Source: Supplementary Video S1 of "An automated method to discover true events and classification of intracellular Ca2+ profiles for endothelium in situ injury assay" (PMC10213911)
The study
The authors film the intact endothelium of aortic strips freshly cut from 1–3-month-old Wistar rats and pinned luminal face up, injure it mechanically, and develop software to find and classify calcium events in the traces of many individual cells.

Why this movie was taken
It is an example recording of the injury assay. The endothelial cells are loaded with the calcium dye Fura-2/AM and viewed by upright epifluorescence with a 40x water-immersion objective. A glass micropipette with a tip of about 30 µm is placed almost parallel to the surface and lowered to injure the cells; a still figure in the paper shows a central, vertical lesion. Single greyscale panel; whether it shows 340 nm excitation (brighter when calcium rises), 380 nm (dimmer) or their ratio is not stated. Images were acquired at 0.33 Hz (about 3 s apart); the movie has no clock and its playback timing is not stated. The tissue may move or lose focus during the manoeuvre. Scale bar 40 µm.

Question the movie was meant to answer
Does Fura-2 fluorescence in the endothelial cells change around a mechanical injury, and if so, when and where?

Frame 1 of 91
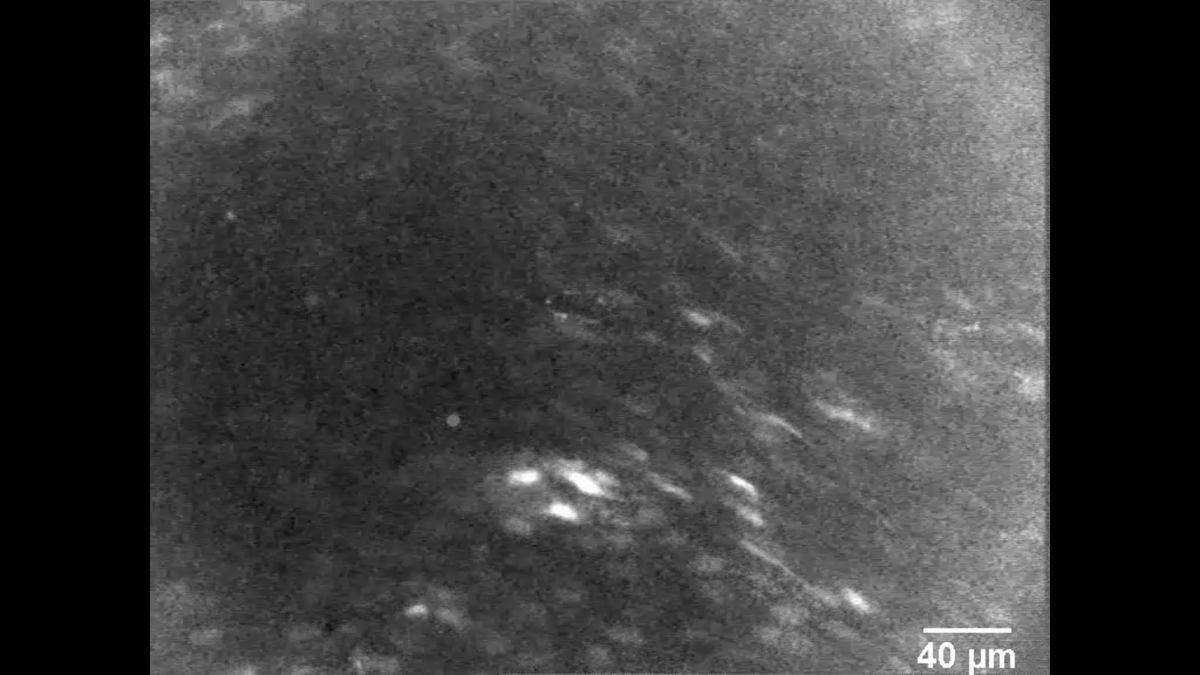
The aortic endothelium is a single sheet of flattened cells lining the lumen, normally elongated along blood flow and resting on an elastin-rich wall. The cells keep cytosolic calcium low by pumping it out and into the endoplasmic reticulum. In other work, calcium rises in these cells drive nitric oxide and prostacyclin release, which relaxes the underlying muscle. Mechanical injury can raise calcium in two ways: torn membranes let it in directly, while ATP leaking from broken cells activates purinergic receptors on neighbours, releasing stored calcium through IP3. Gap junctions may help spread the signal. The experiment asks which surviving cells respond, and when.

At this moment the sheet shows uneven Fura-2 signal: a small group of cells and a few scattered neighbours stand out as spindles roughly 15–20 µm long, many sharing one oblique orientation, as expected of flow-aligned endothelium. Most other cells are dim or blurred, partly because the curved strip is not all in focus. The bright cells could hold more dye or have a different calcium level, through spontaneous activity or damage during dissection; one frame of unstated excitation cannot separate these. No lesion is clearly recognizable yet, so I take this as the provisional baseline.

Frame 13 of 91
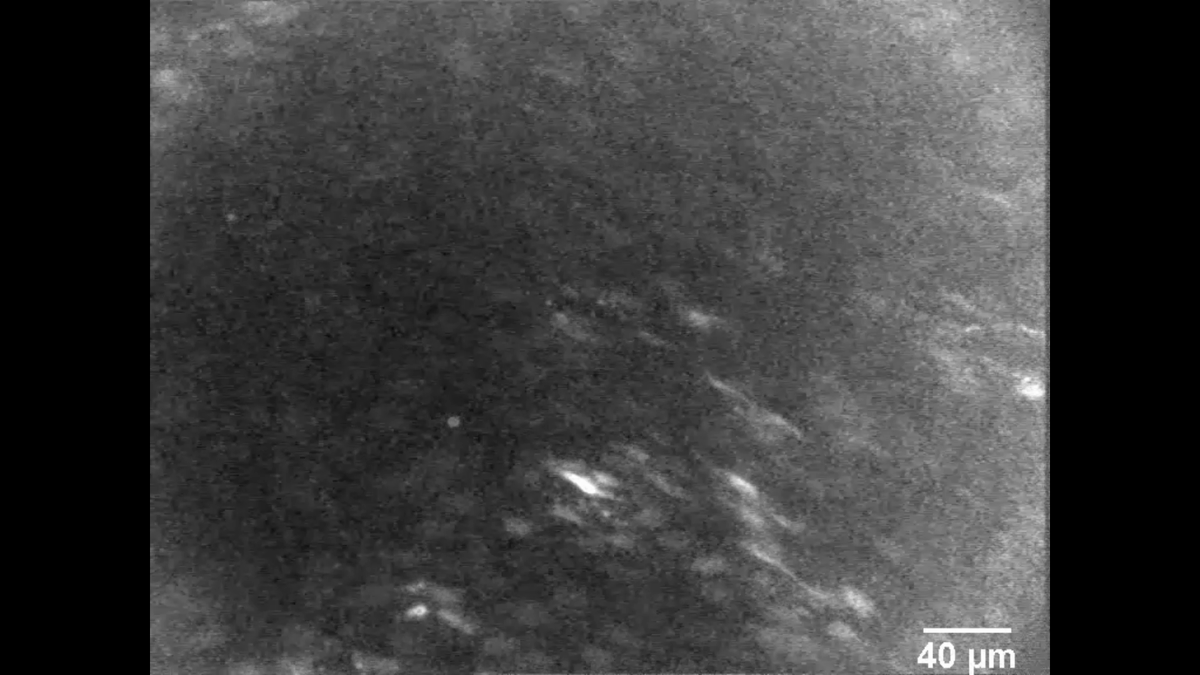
Individual endothelial cells are changing signal independently, with no recognizable lesion yet, so this looks like spontaneous activity rather than an injury response. In the bright group, one cell fades first, its lower neighbour stays bright slightly longer and then fades, while the cell beside them remains bright throughout. A separate spindle-shaped cell downstream or upstream along the same alignment also dims, and late in the interval a cell at the far edge of the field brightens.

Fine striations in the wall come and go, so focus shifts somewhat, but that alone poorly explains fading beside a steady neighbour. If the signal rises with calcium, the fading cells are probably ending transients: IP3-driven release stops, and SERCA and plasma-membrane pumps clear the cytosol. With 380 nm excitation the direction would reverse. Uneven dye loading therefore cannot by itself explain the brightness of the fading cells, though it may explain the persistent one, as could sustained calcium elevation from earlier damage.

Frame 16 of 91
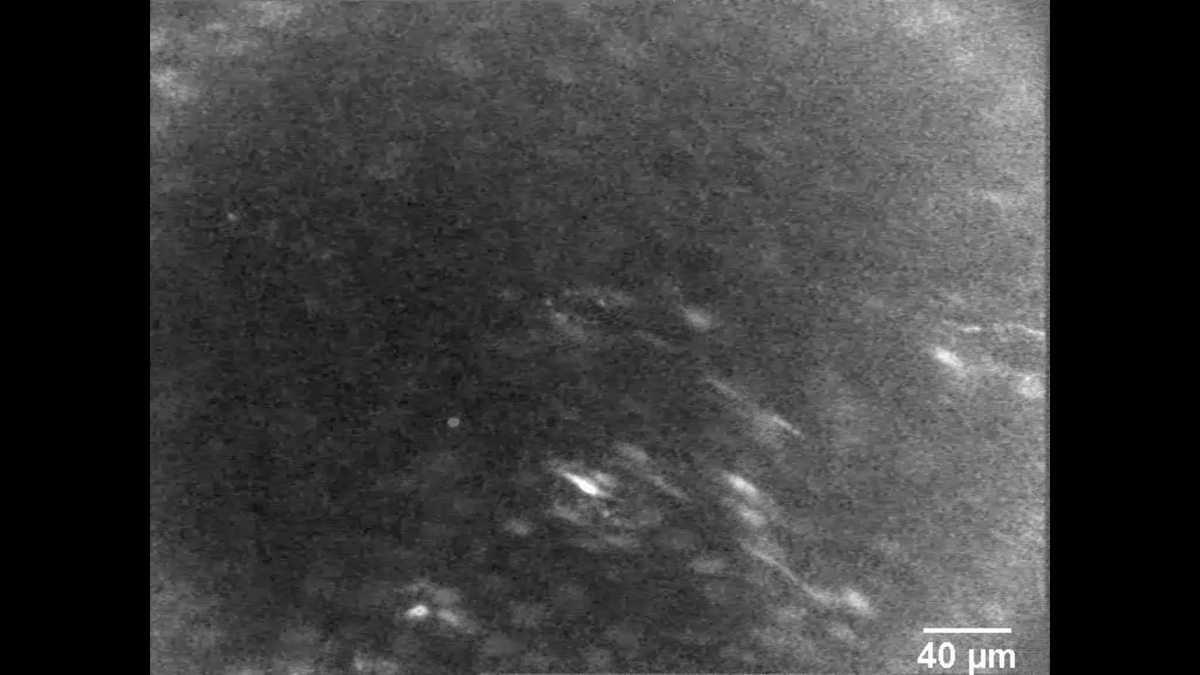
A second endothelial cell near the far edge now fires, while the edge cell that lit up earlier is recovering. The new cell is barely above its surroundings until the last step, then brightens abruptly into a compact spindle along the common cell axis; the edge cell, about 40 µm away, dims over several frames. This fast onset and slower decline suit a calcium transient, in which IP3 receptors open together and empty stores quickly, whereas pumps clear the cytosol more slowly. It modestly favours reading brightening as a calcium rise, though the two phases come from different cells.

The first cell might have triggered the second through ATP or gap junctions, but one pair cannot exclude coincidence, and no wave recruits the cells around them. The persistently bright cell and most others hold steady, so a general focus change cannot explain the new signal. With still no recognizable lesion, this remains probably spontaneous activity.

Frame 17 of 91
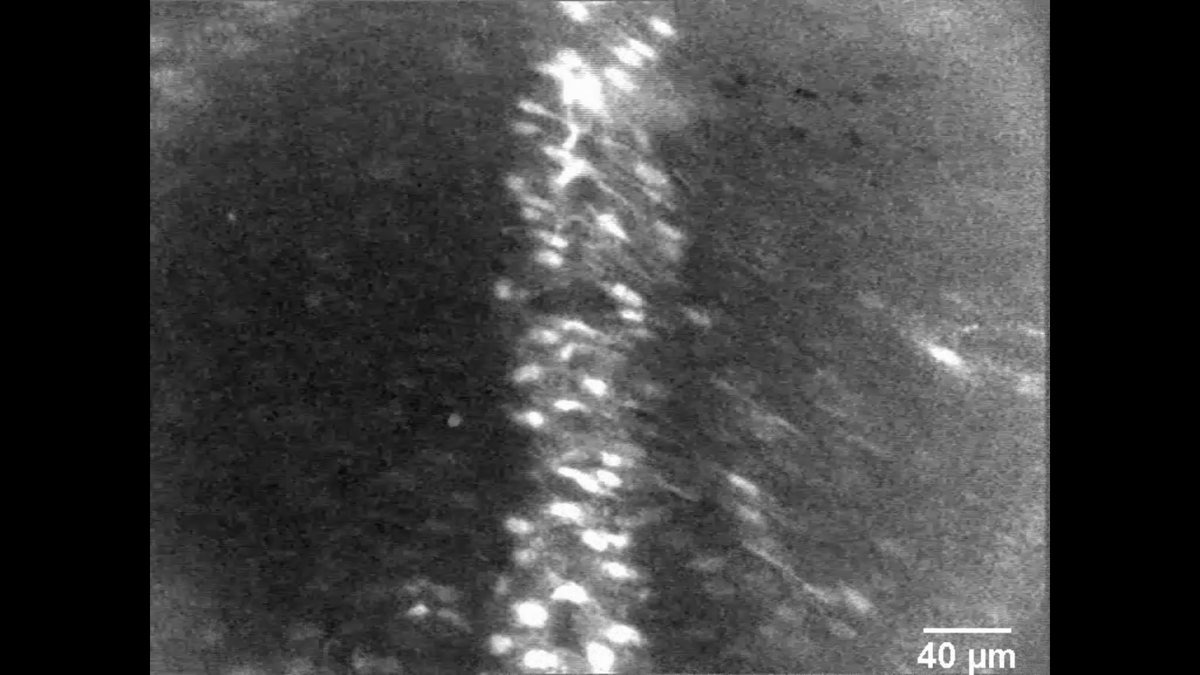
The endothelium has now been injured, and cells along the pipette's path respond almost together. Within one frame step, a band about 60–80 µm wide switches from mostly dim to crowded with bright, oblique cells, crossing the whole field. Cells just outside keep their positions and change little, so neither refocusing nor tissue shift explains it. The path of the pipette within the band is unresolved.

Brightening strongly favours a signal that rises with calcium: membrane tears, stretch-activated entry and ATP-driven store release could all contribute. The band is wider than the 30 µm tip, so it probably includes surviving neighbours as well as struck cells, although a broad contact would look similar. Irregular, merged bright patches with haze near one end may be torn cells or leaking dye; which cells survive is not yet clear.

The distant edge cell, over 100 µm away, began firing before injury, so its further brightening need not be a wound response. No wave beyond the band is visible yet.

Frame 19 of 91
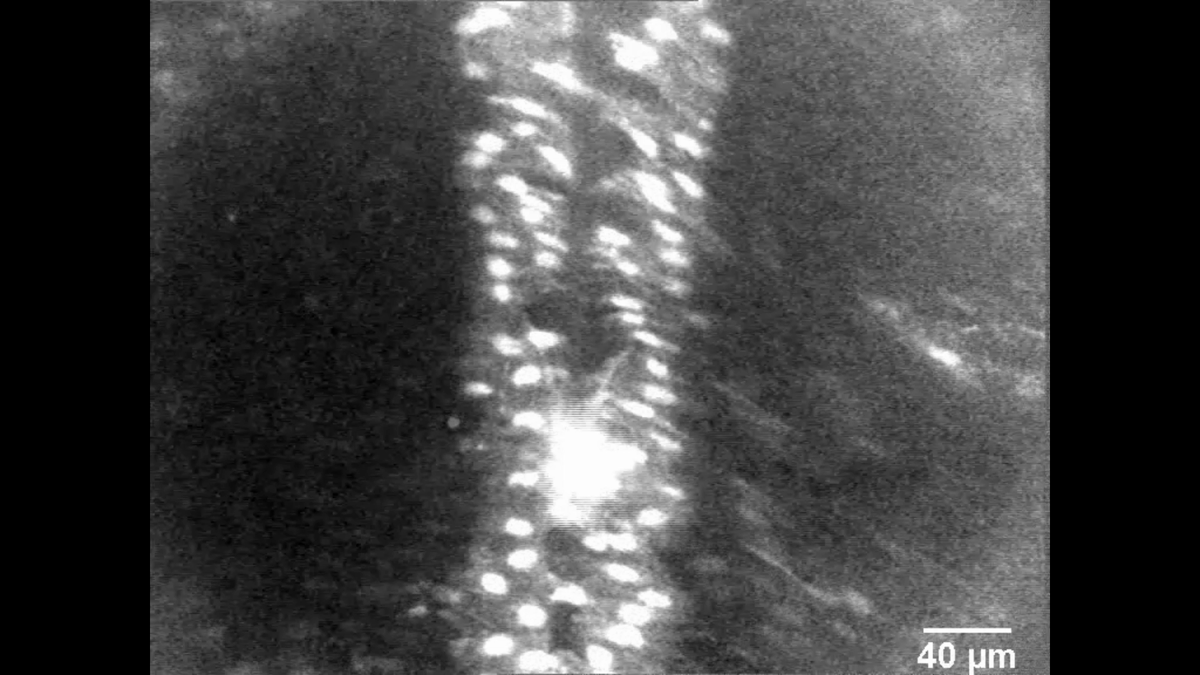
The injury response is spreading outward through the surviving endothelium, while the struck cells are being lost from the middle. The bright band widens to about 100-115 µm as roughly one or two more rows of cells light up on both flanks. These intact, compact ovals, probably the thick nuclear regions of flat cells, lie beyond the earlier band, which points to signalling between cells: ATP spilled from broken cells acting on purinergic receptors, gap-junction transfer of IP3 or calcium, or both. Tissue stretch could contribute. Only one new image separates the two states, so if it took 3 seconds the front moved at about 5-6 µm/s.

Between the flanks, a patchy dark lane now marks the probable lesion, where cells have detached or lost their dye. The merged patches at its upper end are gone, and a saturated mass with a trailing strand lies farther down the lane. It is probably scraped-off cells and debris gathered by the pipette, so its brightness cannot be read as calcium.

Most distant cells stay unresponsive. The unlit sheet darkens as a whole, probably through shading or a focus change, so dimming of cells just beyond the band cannot be read as calcium clearance. The distant cell that fired before injury still stands out as strongly above its surroundings.

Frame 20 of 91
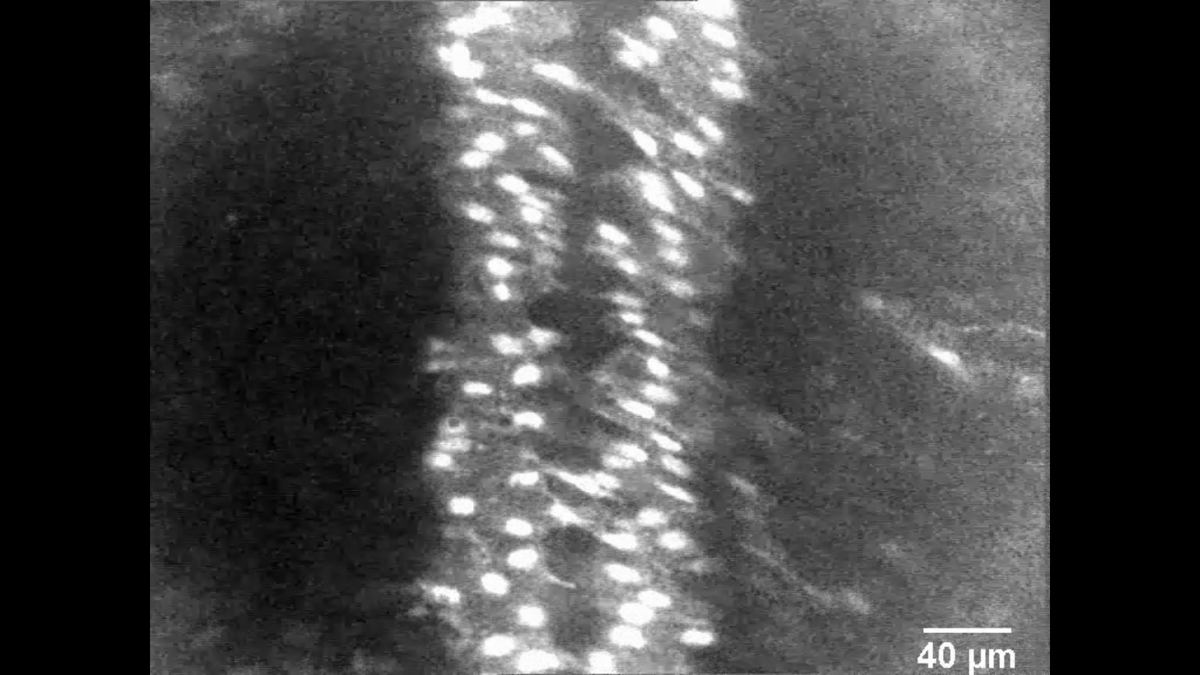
The calcium response is still travelling outward, recruiting roughly one more row of surviving endothelial cells on each flank. Cells that were dark beyond the border now light up, while those behind the front mostly stay bright, so the band reaches about 120-135 µm. If this step is one 3-second acquisition, the front moved about 4 µm/s, slightly slower than in the step before. Orderly recruitment beyond an already responding row supports cell-to-cell signalling over direct contact, but diffusing ATP and gap-junction transfer remain indistinguishable. Most cells farther out are still silent.

The saturated mass has gone, supporting loose or pipette-carried material. Its removal exposes dark gaps crossed by a few bright, elongated cells, so denudation here looks incomplete. A few cells bordering the lane dim, through early calcium clearance or dye loss from damage.

A fainter signal fills the thin cytoplasm between the compact nuclear regions, so the signal has risen throughout the responding cells and not only where they are thick.

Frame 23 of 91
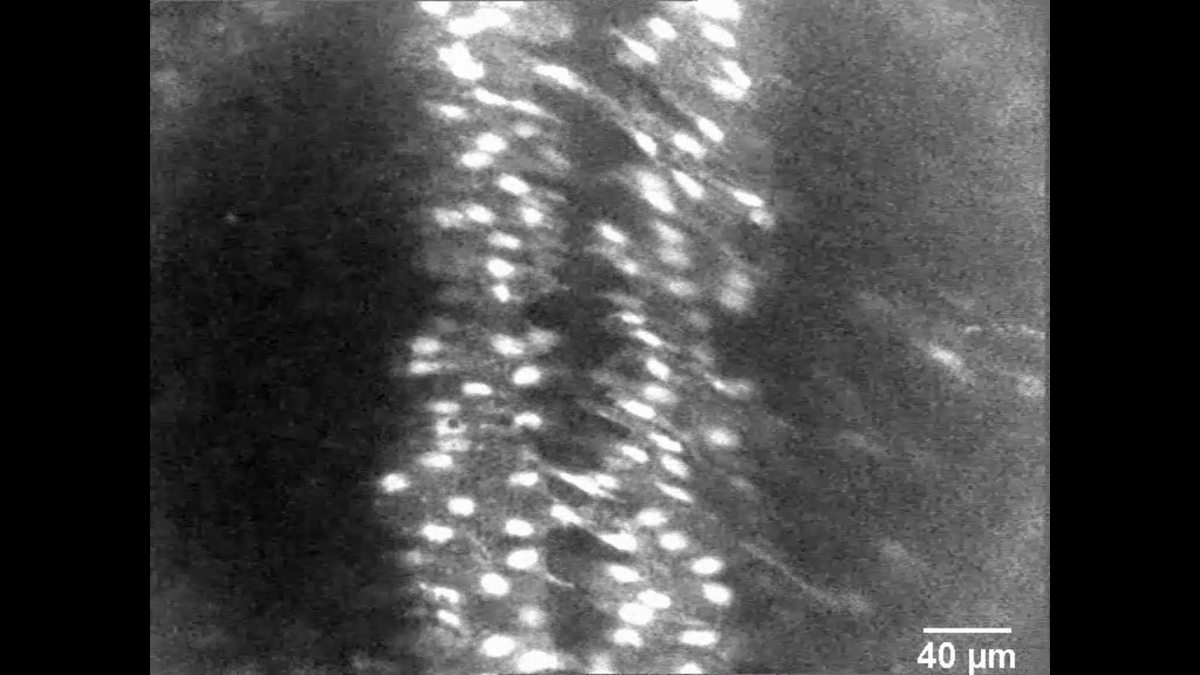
The calcium response is still recruiting surviving endothelial cells, but its front is slowing. The responding band reaches about 145-160 µm, roughly 10-14 µm more per flank. If the two visible steps are 3 seconds each, that averages about 2 µm/s, against about 4 in the step before, and the second of the two steps is the slower. A decrementing signal would behave this way: ATP diluted and degraded by ectonucleotidases, or IP3 thinning as it passes through gap junctions.

Recruitment goes cell by cell. On both lower flanks, one cell lights before its outer or adjacent neighbour, and some edge cells rise from faint to bright over successive steps, making the front ragged. Differences in receptor sensitivity or coupling probably contribute.

Most cells behind the front remain bright, so their calcium is still elevated, though saturation hides modest decline. Several cells and thin cytoplasmic areas bordering the lesion fade, sharpening the dark gaps; dye leakage or calcium recovery could explain this. The distant cell that fired before injury is now dimming, and most cells beyond the front remain silent.

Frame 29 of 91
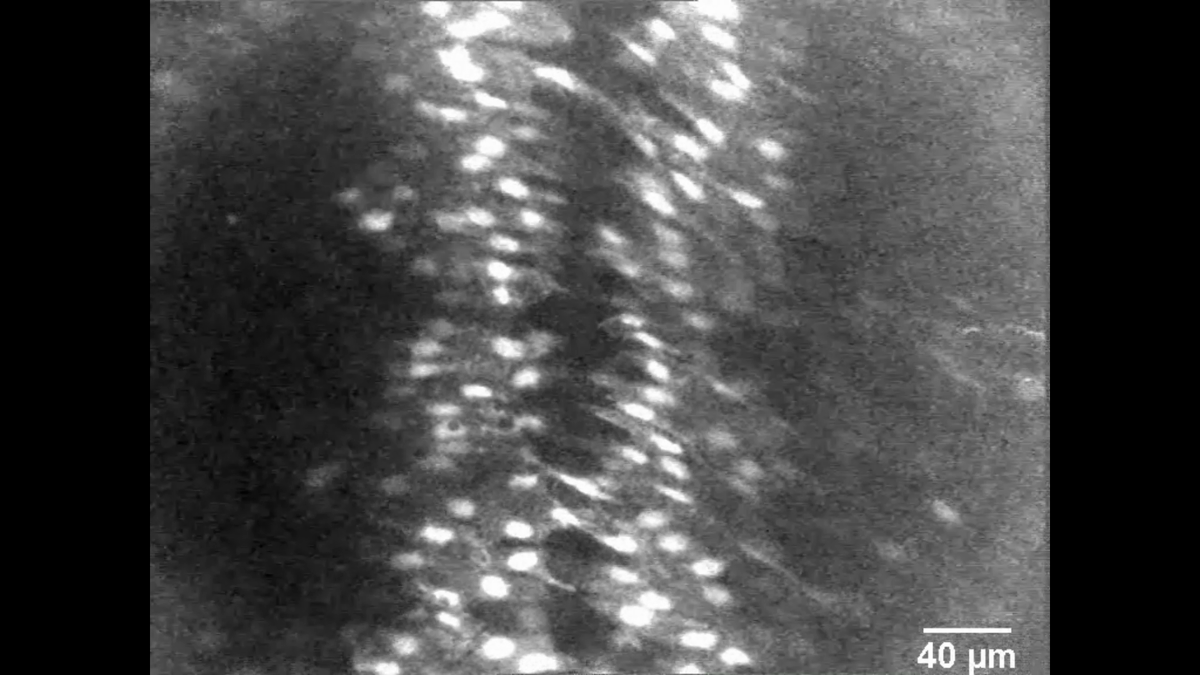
The calcium wave is breaking into scattered responses at its outer edge, where the earliest edge cells are already recovering. A pair at the lower end and a small cluster on the upper flank fire roughly 20-30 µm beyond the former border. In the cluster, an inner cell rises first and two outer neighbours light abruptly later. Intervening areas stay dark, so the signal is probably near threshold for many cells.

Several flank cells that were bright fade over about four visible steps, roughly 12 seconds if each is 3 seconds; one brightens and dims within this interval. They lie away from the cut, beside steady neighbours, so dye leakage or bleaching explains this poorly. Pumps are probably clearing calcium as IP3 falls. Most inner cells remain bright, consistent with stronger store release plus calcium entry, although saturation may hide decline.

A lone cell about 100 µm beyond the band also fires; without recruited cells between, it may be spontaneous.

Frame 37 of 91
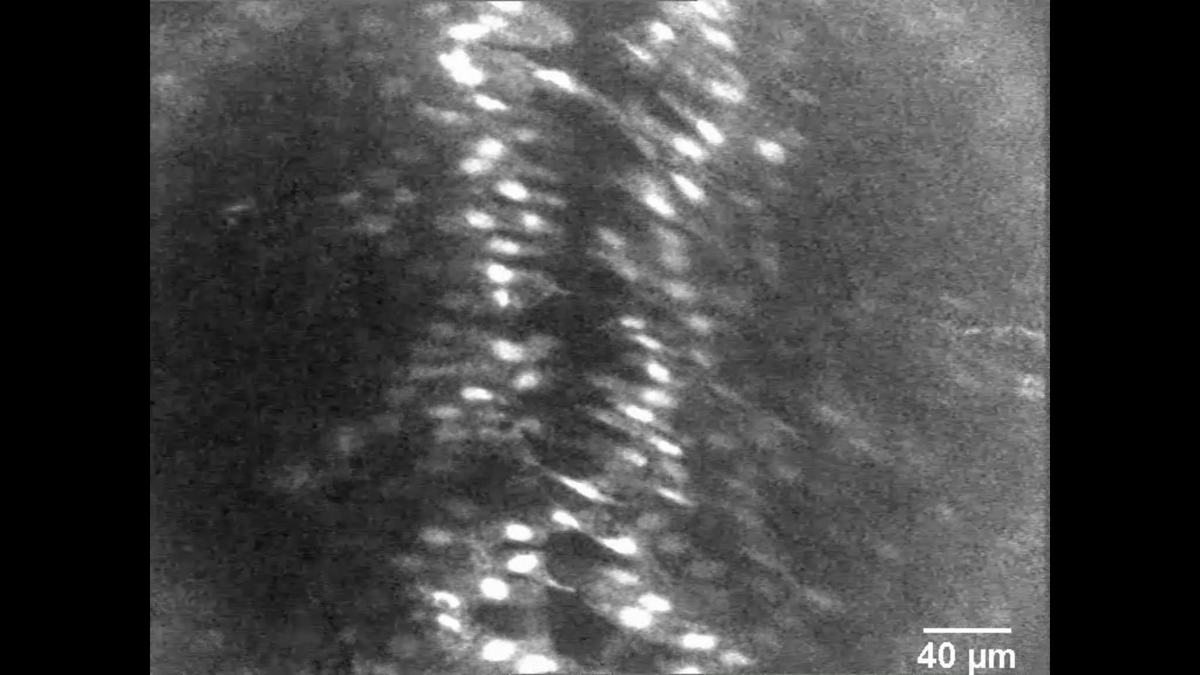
The endothelium is now recovering mainly from the outside in: outer flank cells clear their calcium while the inner rows stay elevated. Over five visible steps (15 seconds if each is 3 seconds), responders more than about 55 µm from the lesion's midline lose half or more of their rise, while those 25-55 µm away keep most of it. Outer cells probably received a weaker, briefer IP3 stimulus; continuing ATP exposure or calcium entry through stretched or torn membranes could sustain the inner response. In earlier work on rat aorta, entry through connexin hemichannels left unpaired by lost neighbours was proposed to do this [PMC3851245].

The wave no longer advances as a front, but cells beyond it still fire. In the detached upper cluster, one outer cell dips, peaks again about 9 seconds after its first peak, then clears, so it can release calcium twice in quick succession. A cell about 60–70 µm beyond the opposite flank lights abruptly and then fades, another at the upper border brightens while a neighbour dims, and a far cell appears in the last step. Such opposite changes argue against a general focus shift; late ATP signalling and spontaneous activity both remain possible.

A cell bordering the lower lesion and a nearby one fade early beside persistently bright cells, so recovery or dye loss remains unresolved there.

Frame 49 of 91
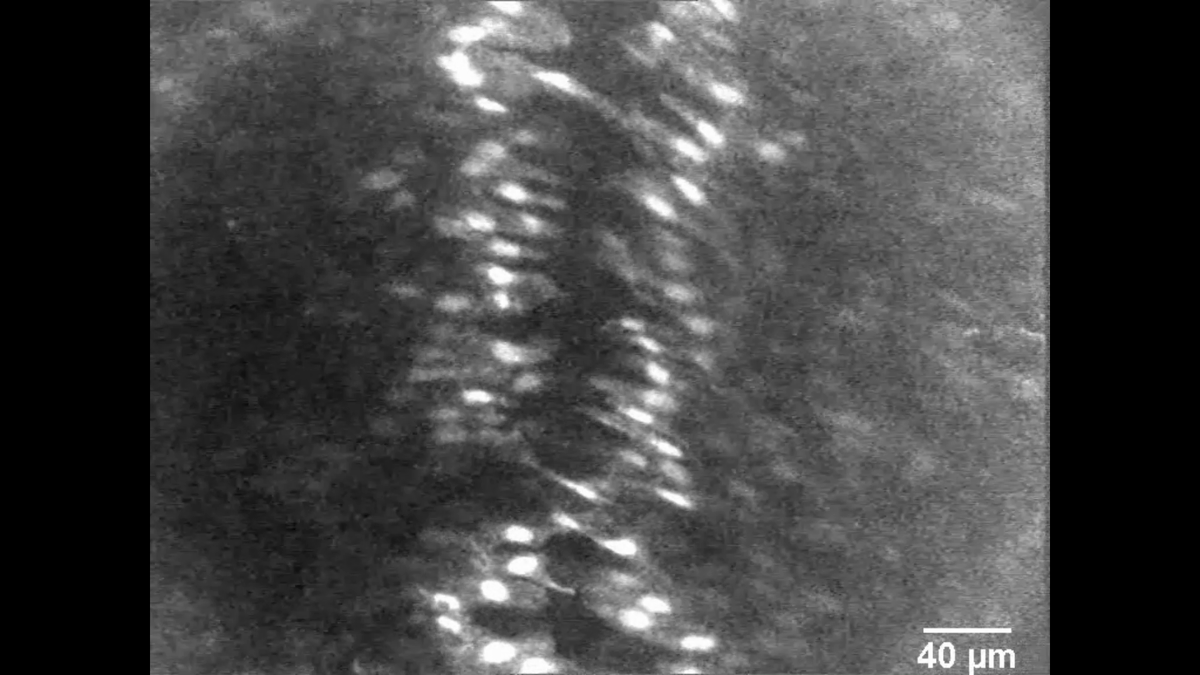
The endothelium keeps clearing calcium, but one flank now produces a run of delayed, brief transients while the inner rows stay high. A cell just outside the inner row rises first. One about 15 µm away along the flank and another farther up follow, then a cell about 20 µm farther out, and finally a dim pair beyond the upper flank, where one cell lights clearly. Each brightens quickly; the second is nearly gone about six movie frames later, while the first fades more slowly.

The order drifts outward but skips cells, so it is not a renewed front. The run includes true repeat firing: the cell farther up joined the injury wave, recovered, and now fires as strongly again, about 35–40 seconds after its first rise. That is what refilled stores and recovered IP3 receptors under lingering ATP would allow. The first two had responded only weakly before, and the cell farther out had not responded at all, so delayed first responses are mixed in.

Most inner-row cells barely change, suggesting sustained calcium entry, although saturation or trapped dye could mask recovery; cells right at the lane fade more. An inner pair and the lone cell beyond the opposite flank dim gradually. The lesion remains open, with no visible closure.

